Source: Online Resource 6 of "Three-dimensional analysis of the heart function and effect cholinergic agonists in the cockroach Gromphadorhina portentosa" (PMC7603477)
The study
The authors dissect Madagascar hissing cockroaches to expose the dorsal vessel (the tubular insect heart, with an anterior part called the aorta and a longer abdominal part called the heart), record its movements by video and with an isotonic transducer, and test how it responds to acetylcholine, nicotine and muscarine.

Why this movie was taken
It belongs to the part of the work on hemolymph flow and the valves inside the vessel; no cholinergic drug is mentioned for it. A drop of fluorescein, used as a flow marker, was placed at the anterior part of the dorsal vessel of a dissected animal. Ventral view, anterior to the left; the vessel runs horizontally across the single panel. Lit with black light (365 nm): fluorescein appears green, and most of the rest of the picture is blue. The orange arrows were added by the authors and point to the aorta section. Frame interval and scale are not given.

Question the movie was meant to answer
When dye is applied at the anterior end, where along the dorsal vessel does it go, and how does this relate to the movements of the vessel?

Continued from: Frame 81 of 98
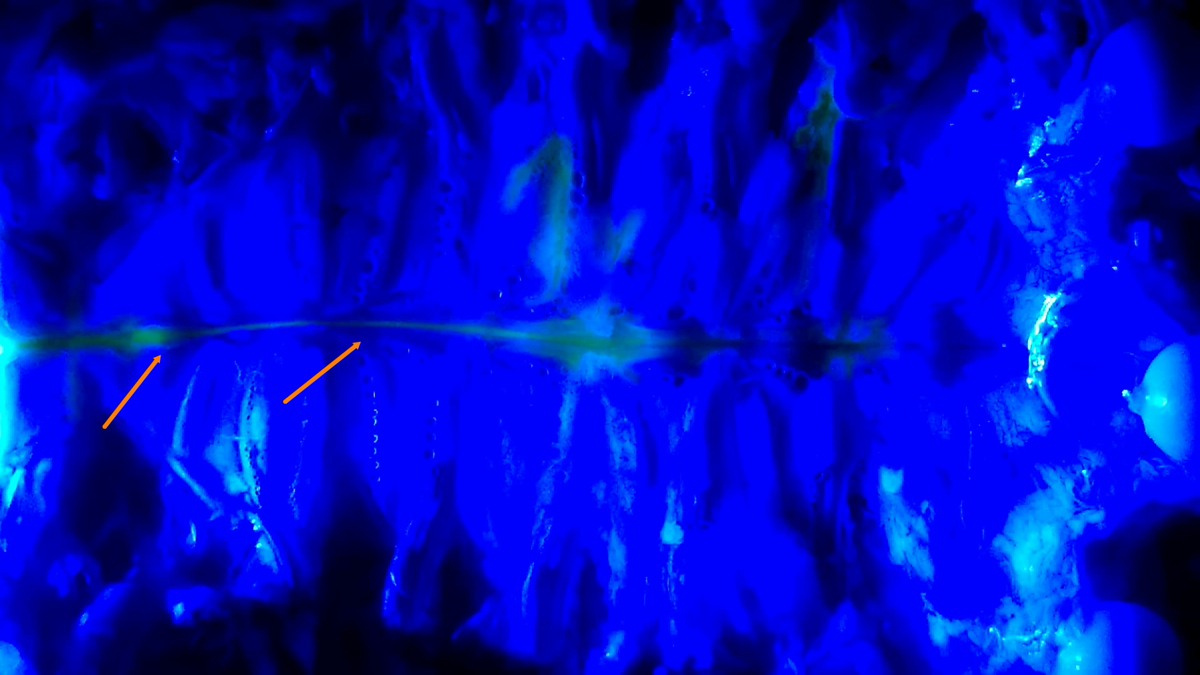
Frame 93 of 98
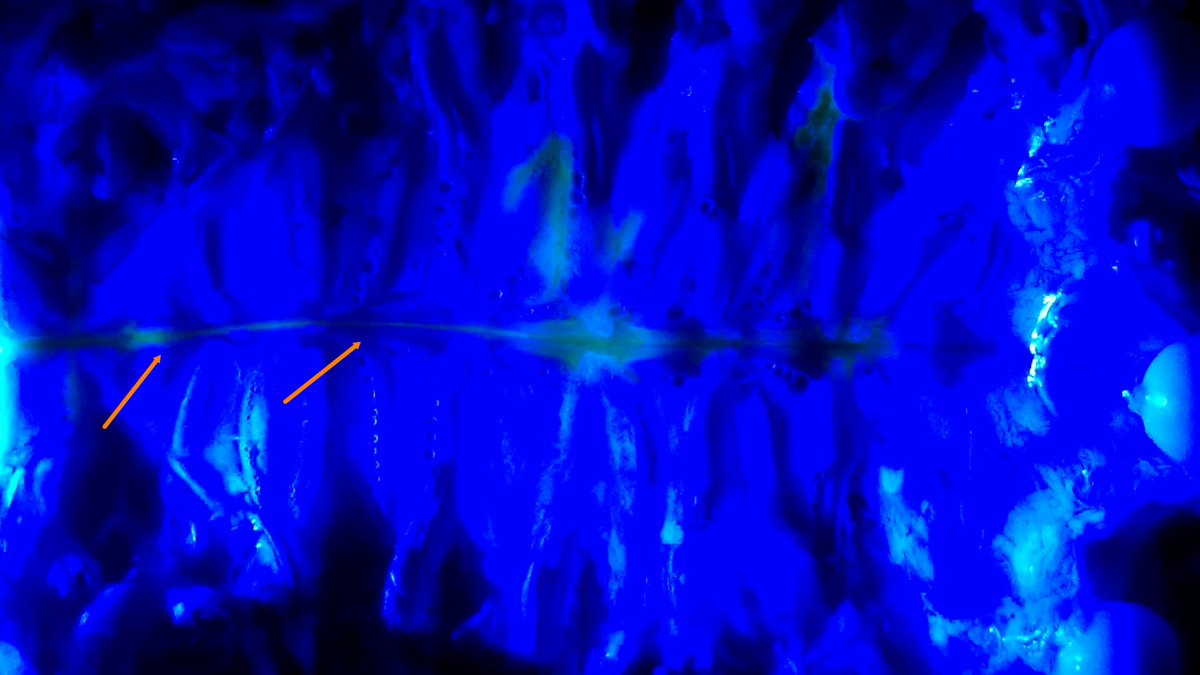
The heart is now carrying faint dye behind its pale front region. From about frame 85 its dark midline lightens progressively backward, and a thin thread extends toward the posterior patches, while the tissue on either side of the midline hardly changes. The streak at the front of the heart and the strand in the rear aorta weaken over the same frames, so the second slug has probably moved on along the tube.

The aorta also appears to be starting its third refill. The thread between the arrows keeps thinning until about frame 89, then broadens and strengthens, first in its middle and only later just behind the first arrow. The swelling ahead of that arrow loses much of its dye before this gain begins, so that loss is not simply transfer into the thread; some dye may have gone back toward the head or been diluted. Local reopening of the lumen, drawing a little dye through the narrow neck, fits best.

At and behind the second arrow the aorta still narrows to a fine strand. Draining behind and refilling in front therefore overlap, as expected if relaxation follows the narrowing backward, though the wall itself is not resolved.

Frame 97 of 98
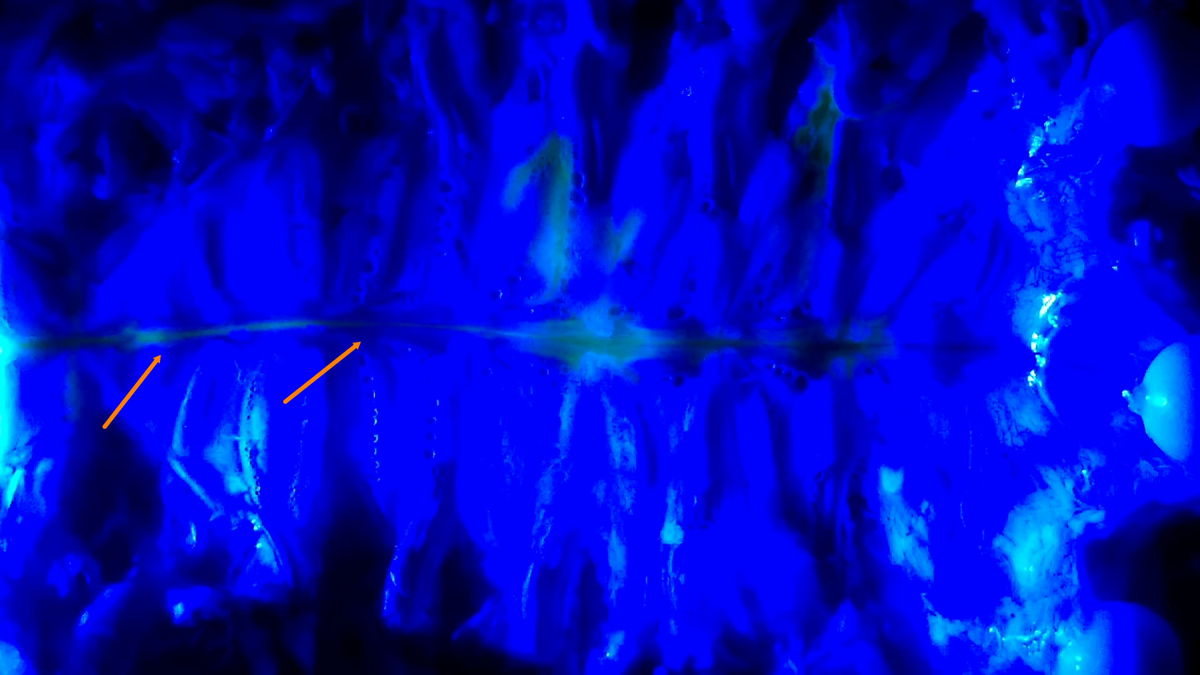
The aorta continues its third refill while dye from the previous pulse travels deeper into the heart. The thread just behind the first arrow broadens and strengthens in both steps and joins the swelling more continuously. The gain reaches toward the second arrow but not past it, where the aorta keeps fading to a barely visible strand. The front therefore reloads while the stretch behind is still nearly empty. This recurrence supports a rhythmic fill-and-drain cycle, probably with the aortic wall relaxing from front to back; a valve opening near the first arrow could do the same.

In the heart, the midline behind the pale region now forms a faint continuous thread that ends just short of the posterior patches, which are unchanged. The streak at the front of the heart weakens further, so this is most likely dye passed on from there. No dye from the third slug has reached the heart.

Over the movie, dye placed at the head end has moved backward through the aorta in pulses, with part of the first pulse returning forward, and has entered the heart and, faintly, the stretch behind its front region.

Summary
The cockroach's dorsal vessel is a muscular tube that in insects usually pumps hemolymph forward, from the abdominal heart through the aorta to the head. Here the aorta carried fluorescein backward, in separate slugs. The first passed the second arrow by frame 13 and entered the front of the heart by about frame 17; the aorta then thinned. From about frame 19, and clearly at frames 25 to 33, part of it moved forward again and met the second slug coming from the front. The second slug filled the stretch between the arrows (frames 33 to 41), turned backward past the second arrow (frame 45), crossed into the heart (frames 51 to 57) and spread along the midline of its pale front region by frame 69. The aorta thinned from front to back (frames 57 to 89) while a third slug waited at the first arrow, then began to refill (frames 91 to 97). Meanwhile faint dye ran on along the heart's midline.

The dyed column between the arrows was about three times wider at its fullest (around frames 37 to 45) than at its narrowest (frames 23 and 67 to 89). The aorta therefore probably distends to fill and narrows to empty. The picture dimmed in steps between frames 29 and 45; the forward shift and the loading exceed what that explains.

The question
The movie answers where the dye goes. It moves backward past both arrows, enters the heart (frames 17 and 53 to 69) and later appears as a faint midline thread ending just short of the posterior patches (frames 85 to 97). The patches themselves were present from the start and do not change. Dye probably travels inside the lumen, because it stays in a narrow line. Flow is not purely backward: part of the first slug returned forward while the aorta widened.

The link to vessel movement is partly answered. Filling goes with a wider column and emptying with a narrower one that spreads from front to back. Dye concentration alone does not explain this, because faint dye near the second arrow was wide at frame 41 and bright dye between the arrows was already narrow at frame 17. The wall itself is not resolved, so suction, squeeze and valve action cannot be separated.

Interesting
1. The aorta halts the third slug at a blunt end by the first arrow (frames 69 to 81). When refilling begins, the thread widens first in its middle, not beside the slug. A valve or locally contracted segment could gate entry. I am fairly sure of the halt, unsure of its cause. Sectioning or high-magnification imaging there, with wall tracking, would help.

2. A short dark band marks the junction of aorta and heart, and the second slug crosses it as a tapering streak (frames 53 to 65). The first slug moved forward again past this place (frames 25 to 31), so if a valve lies there it does not block either direction completely. It may only be overlying tissue. Confidence in the two-way passage is moderate to high, in a valve low. Lumen-confined tracer beads and sections would test this.

3. The aorta's fillings are unevenly spaced: the second begins roughly 26 frames after the first, the third roughly 65 after the second. Mosquito hearts periodically alternate contraction direction (PMC6121077), whereas grasshopper hearts showed brief backflow after forward flow events but no sustained retrograde transport (PMC2672055). Either pattern might underlie what is seen here, as might dissection or pressure from the drop. Confidence is low because real frame timing is unknown. Timed recordings with dye applied at each end, in intact and dissected animals, would help.

